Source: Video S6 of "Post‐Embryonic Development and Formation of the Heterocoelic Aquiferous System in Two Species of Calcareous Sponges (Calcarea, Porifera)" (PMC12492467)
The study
The authors collect free-swimming larvae released by two calcareous sponges, let them settle in dishes, and follow metamorphosis and juvenile development by live microscopy and in fixed specimens, to describe how the body and its water-canal (aquiferous) system are built.

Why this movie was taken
It is part of the live description of Paraleucilla magna after settlement. It shows an untreated, unlabelled juvenile, filmed by differential interference contrast (DIC) on an inverted microscope, so grey levels show optical relief and not a marker. A title card opens the movie; it gives the period as 12-24 h after settlement and the interval as 30 s per frame. A clock at upper left gives elapsed time; whether it counts from settlement or from the start of filming is not stated. There is a single panel and no scale bar is given. At this stage the paper distinguishes an inner cell mass and an outer covering of flattened cells (pinacocytes).

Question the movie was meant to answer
What, if anything, happens to the inner cell mass and to the overall body organisation of the juvenile during this period?

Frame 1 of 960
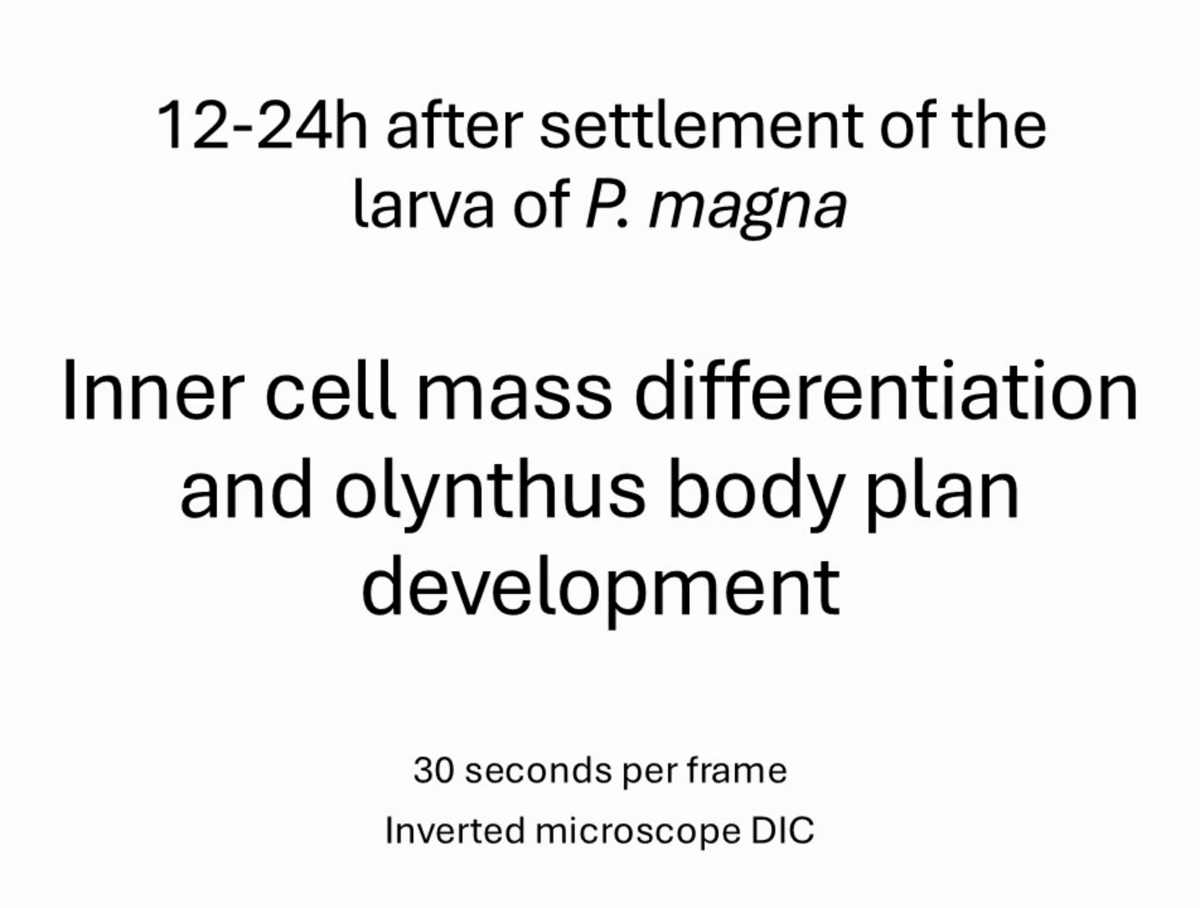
The subject is a newly settled juvenile of *Paraleucilla magna*, a calcareous sponge rebuilding a swimming larva into a filter-feeder. In related calcaronean sponges, the amphiblastula larva carries flagellated cells at the front and larger granular cells behind. At settlement the flagellated cells move inside and lose their flagella, while the granular cells spread over them as flattened pinacocytes. That gives the two parts distinguished here, an inner cell mass and a thin outer covering. From other work, the inner mass is the main source of choanocytes, the collar cells whose flagella drive feeding currents, and cells in the space between the layers include sclerocytes, which secrete calcite spicules. The simplest functional result is the olynthus: one choanocyte-lined chamber, fed by pores and emptied through an osculum.

The movie asks whether the solid mass reorganises around a cavity, and whether spicules or openings appear, between 12 and 24 h after settlement. DIC can show cell movement, cavities and spicules, but cell identity must be inferred from shape and position.

The juvenile is not yet in view, so its starting state is unknown. This opening card names inner-mass differentiation and olynthus development, which is the authors' interpretation. I would expect a compact, pinacocyte-covered mass, probably without a working canal system.

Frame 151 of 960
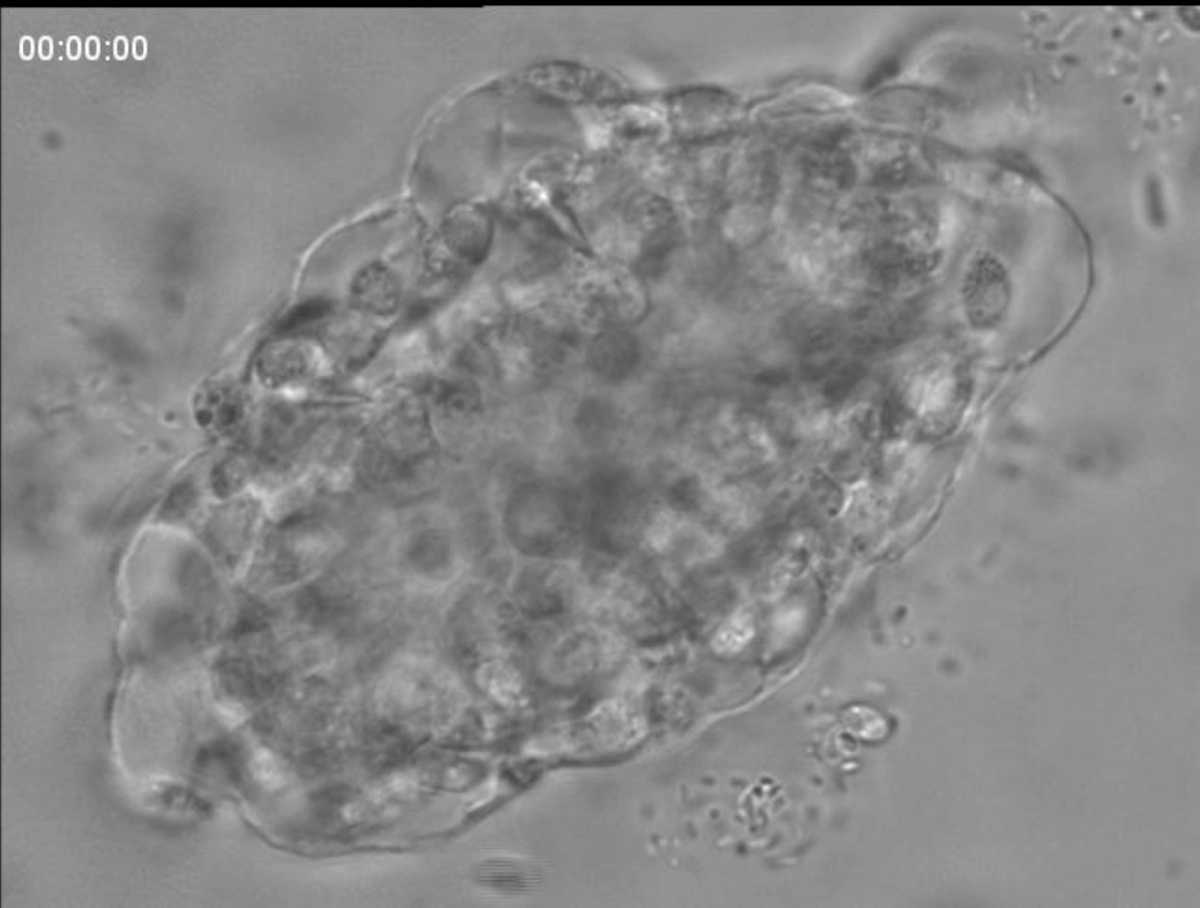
The juvenile begins the record already organised into two layers, with a thin epithelium sealing a crowded inner cell mass. The covering is drawn out so finely that pinacocytes show mainly as an outline, and in several places it bulges well clear of the mass. My earlier expectation of a compact body therefore needs adjusting: clear spaces already separate the layers there. These are probably filled with fluid or the first mesohyl matrix, held in by the pinacocytes, though large vacuoles or local blistering could look similar.

Rounded, granular cells lie in or beside these spaces, including one with a clear, nucleus-like area under the bulge at one end. They could be future mesohyl cells, sclerocytes or pinacocyte cell bodies; shape alone cannot decide. A few short, straight, needle-like features near the margin might be early spicules, but cell edges are an alternative.

The centre shows no definite choanocyte-lined cavity, and no osculum or pores are evident, so there is no sign yet of a working pump. This is the clock's zero, so no rate of change can be read.

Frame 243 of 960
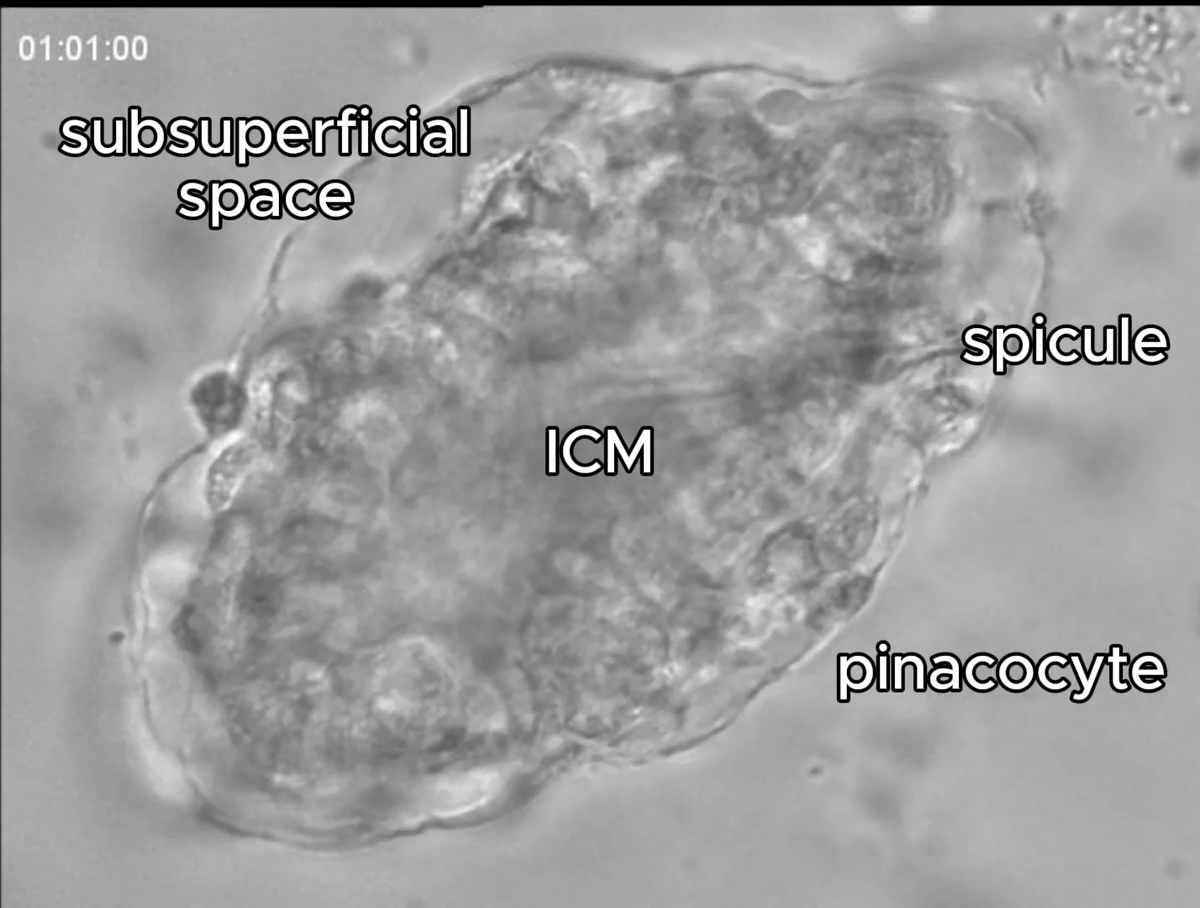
Over this hour the pinacocyte covering keeps remodelling while the inner cell mass stays solid. The two separate bulges along one flank give way, by about 30 min, to one long space under a continuous thin epithelium, while bulges at both ends swell, flatten and shift within minutes. Such quick reversals suggest that fluid is being redistributed as pinacocytes contract, spread and change their attachments, rather than growth. The authors label this the subsuperficial space, which favours a compartment between the layers over the large vacuoles I allowed earlier.

Granular cells appear and disappear in these spaces, so they are probably motile, though some may simply leave the focal plane. The needles beside the flank hold their straight form for most of the hour, and the authors label a spicule near one end, so sclerocytes have probably begun secreting calcite.

Inside, closely packed rounded to polygonal cells show by 20 min. Their later blurring fits a focus change, not cell loss, and no cavity or osculum is evident.

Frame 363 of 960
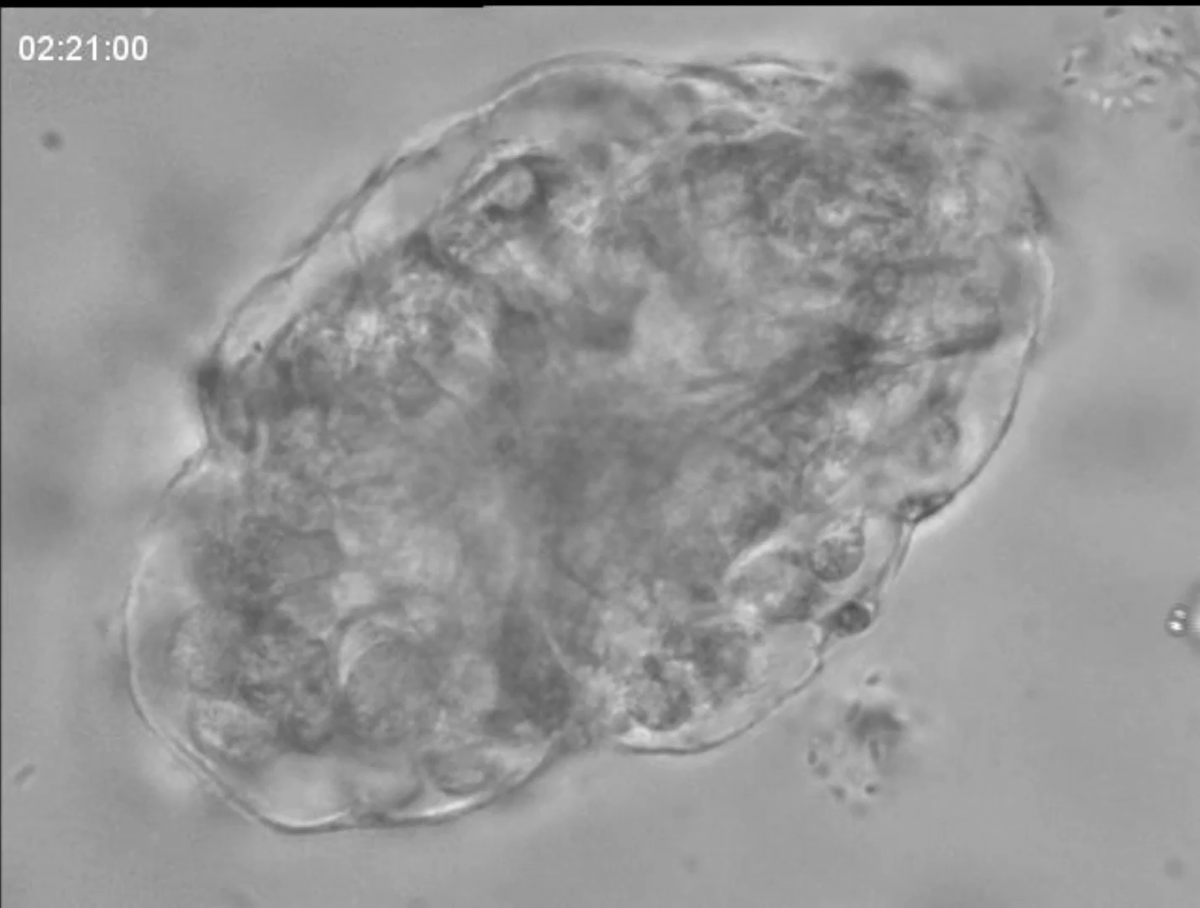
The pinacocyte covering keeps lifting and settling over an inner cell mass that stays solid, so this stretch looks like continued remodelling without a new body plan. The long subsuperficial space persists through nearly 80 minutes but narrows in the last half hour to a strip crossed by fine strands, probably cell extensions or attachments between covering and mass. A rounded cell stays on the flank where thin sheets meet and appears continuous with them. It is probably a pinacocyte whose body protrudes while its margins spread very thin; similar bodies sit at the opposite margin.

Granular cells round up into the space around 1 h 41 min, then change shape or position, which fits migration, though focal shifts prevent tracking each one. Straight needles near one end stand out more clearly and reach toward the covering by 1 h 54 min, supporting spicules, but growth cannot be separated from focus or tilt.

Paler patches within the mass lack a stable, cell-lined boundary, so they are not convincing evidence of a choanocyte chamber; no osculum is evident.

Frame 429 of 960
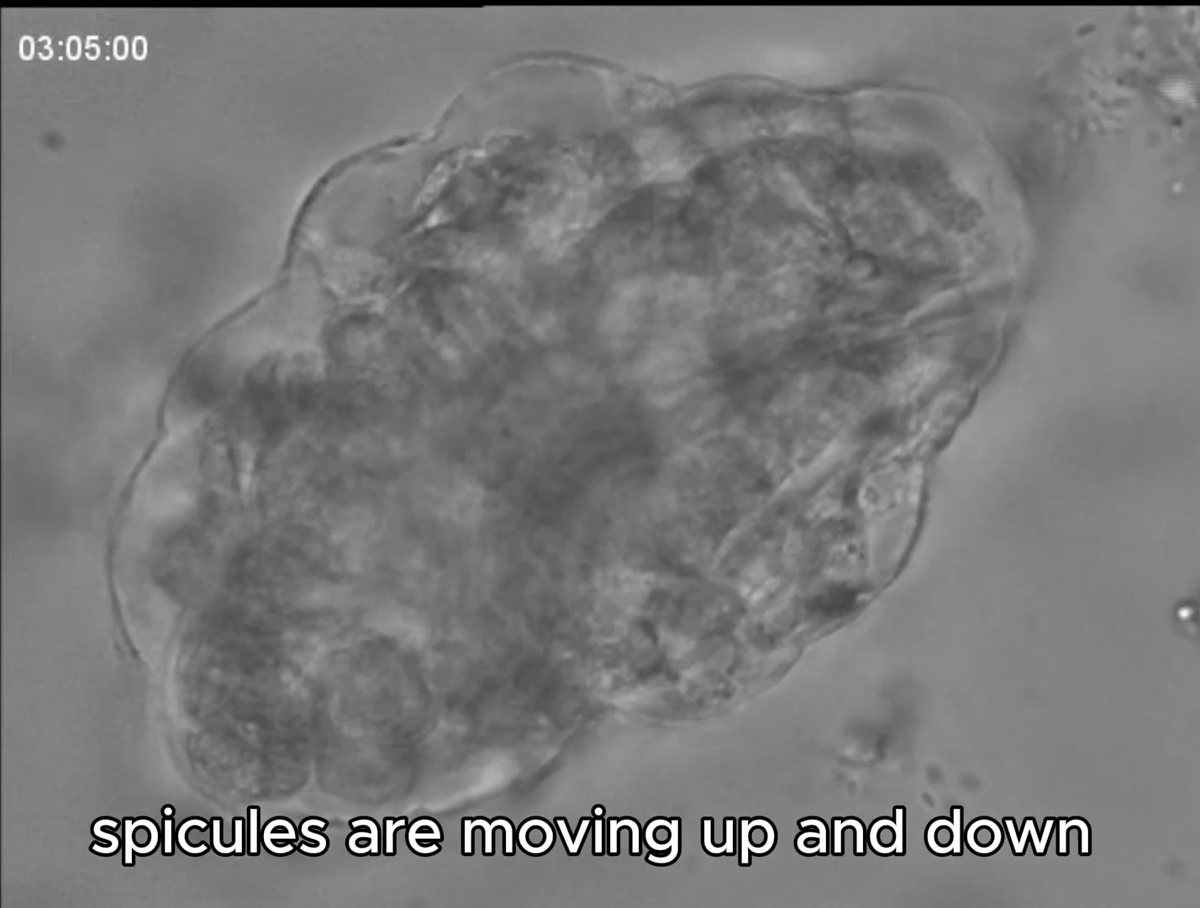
The juvenile now carries a mobile skeleton inside a body whose layout is otherwise unchanged. The needles at one end keep their straight form and their outer tips keep meeting the pinacocyte covering, as they already did earlier. The clearest needle rocks: it tips to an angle roughly 10 degrees shallower near 2 h 58 min to 3 h 00 min and is back within a few minutes. A second long needle becomes clear along the adjacent flank by 3 h 05 min. The authors describe the spicules as moving up and down, which strengthens the earlier identification; vertical movement would also explain needles sharpening and fading without growing. Sclerocytes and neighbouring cells probably push or carry them, though the restless body could move them passively.

The pinacocytes are still reshaping the subsuperficial space. The opposite flank flattens by 2 h 57 min, then swells into separate rounded bulges within eight minutes, while the space at the far end shrinks against rounded cell clusters. This fits shifting fluid and attachments.

The pale area inside the mass changes outline and fades, so a choanocyte chamber remains unsupported.

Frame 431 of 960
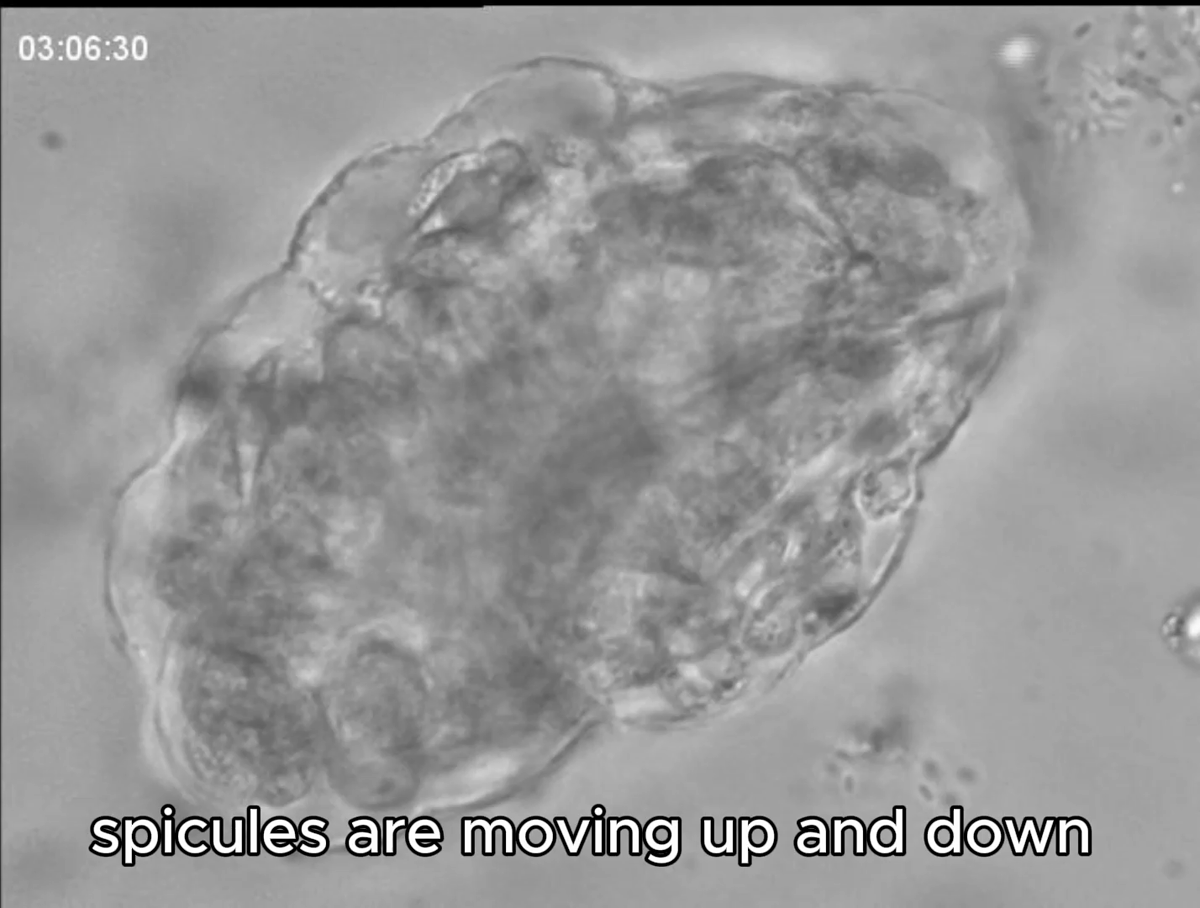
The juvenile keeps the same organisation over these 90 seconds, and the one convincing change is a small adjustment of its covering. On the flank with the bulges, the pinacocyte sheet draws inward between two of them, turning a smooth slope into a notch. The bulges on either side persist, so this fits local contraction or a new attachment to the cells beneath, with only a little fluid displaced.

Granular contents and cell margins sharpen across the whole body, including the rounded cell on the opposite flank, but debris outside changes too, so a focus shift explains much of this. The end needles stay in place while reversing contrast, and the long flank needle fades. This tempers my last note: changes in needle sharpness alone are weak evidence of spicule movement. A tapering, pointed structure inside the notched flank, already faint before, is now clearer and is probably another spicule.

The two rounded cell clusters at the far end remain separated by a cleft, with no chamber or osculum evident.

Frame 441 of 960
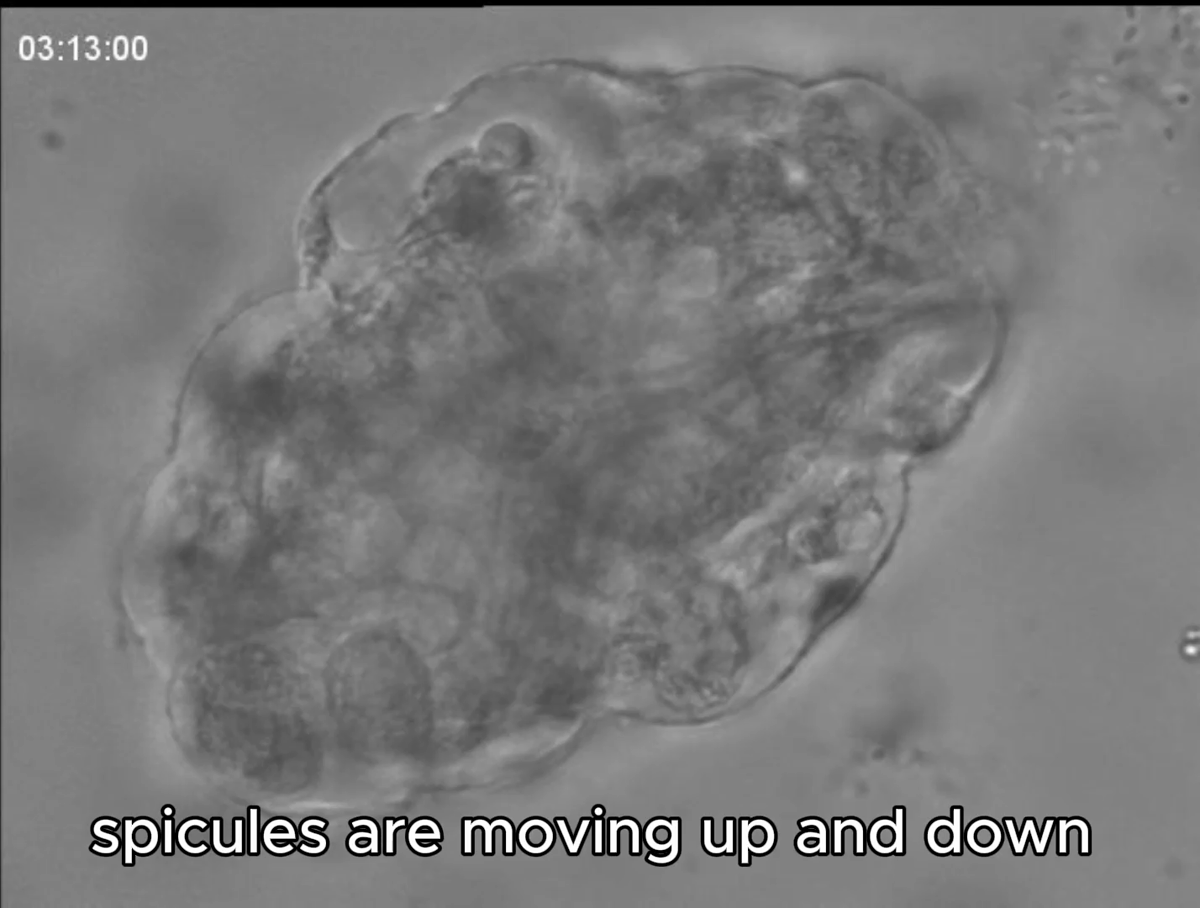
The pinacocyte covering is re-partitioning the subsuperficial space, while the inner cell mass keeps its solid form. On the notched flank, two bulges become one broad space by 3 h 10 min, bounded by a deeper notch. An elongated granular cell there gives way to a dark cluster with a rounded knob projecting into the space, probably cells rounding up or releasing contacts.

On the opposite flank, a new clear blister swells near the needles, while granular cells become exposed in the adjoining pocket. The rounded cell at the sheet junction loses its place there, weakening my earlier reading of it as a fixed pinacocyte body; it may be a mobile cell. The dark body that stays in the sheet nearby is a better candidate.

The end needle swings to a shallower angle as this flank reshapes. That supports real spicule movement, active or passive, better than sharpness did, although focus also shifts. The rounded clusters persist, and no chamber or osculum is evident.

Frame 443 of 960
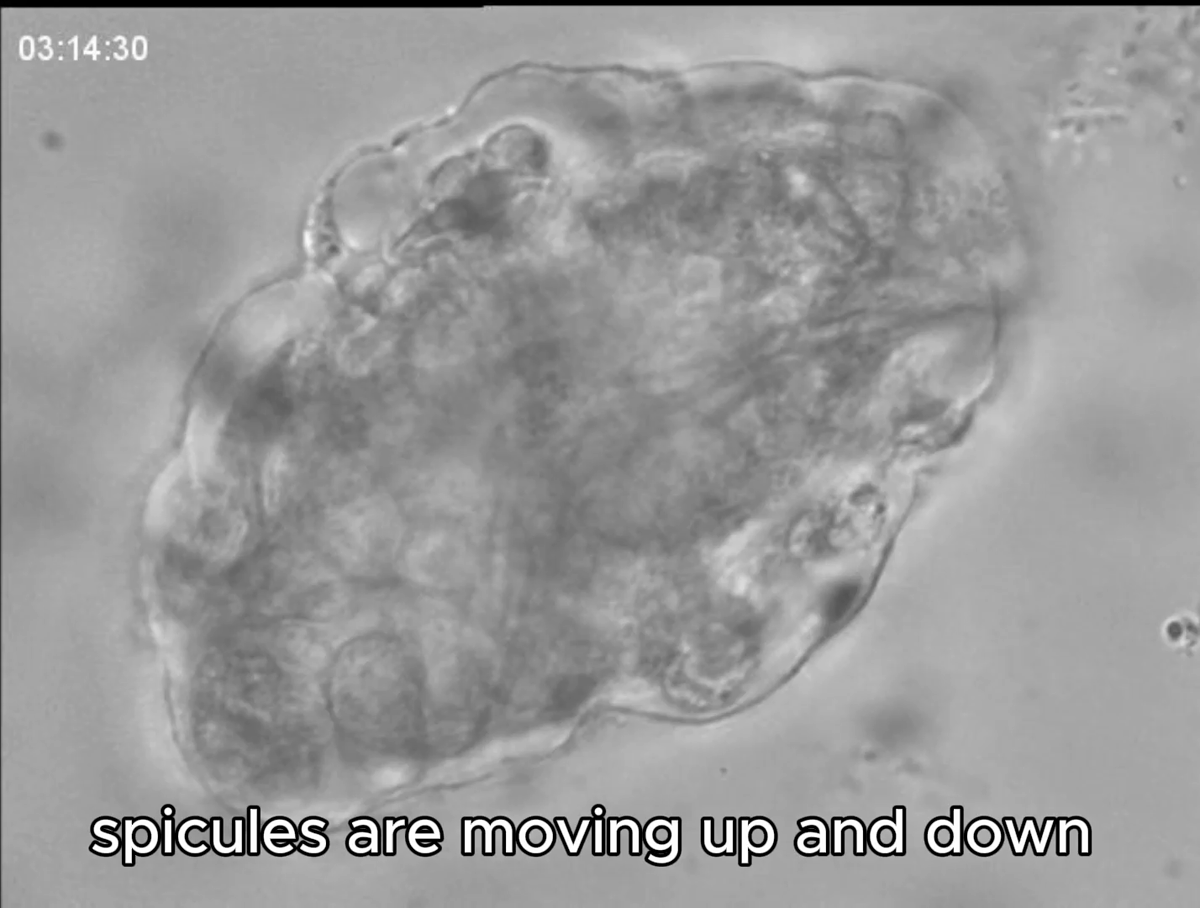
The pinacocyte covering makes only local adjustments over these 90 seconds, and the inner cell mass stays solid. The sheet between the needle-side blister and the adjoining pocket draws in and crumples, and the blister's lower edge flattens. This fits a brief contraction or tighter attachment there that shifts a little fluid. The dark body in the pocket wall keeps its place as the sheet curves past it, which supports a pinacocyte cell body, although an adhering mesohyl cell could look similar.

Inside the pocket, the granular cells change outline, and the large one deeper in now shows a curved, granular rim. On the opposite flank, the projecting knob persists and a second rounded profile shows beside it, so this is probably a group of loosely joined cells. A focus shift, also seen in debris outside, may have revealed these details, so neither migration nor division can be claimed.

The end needle changes angle only slightly, adding little evidence for active transport. No chamber or osculum is evident.

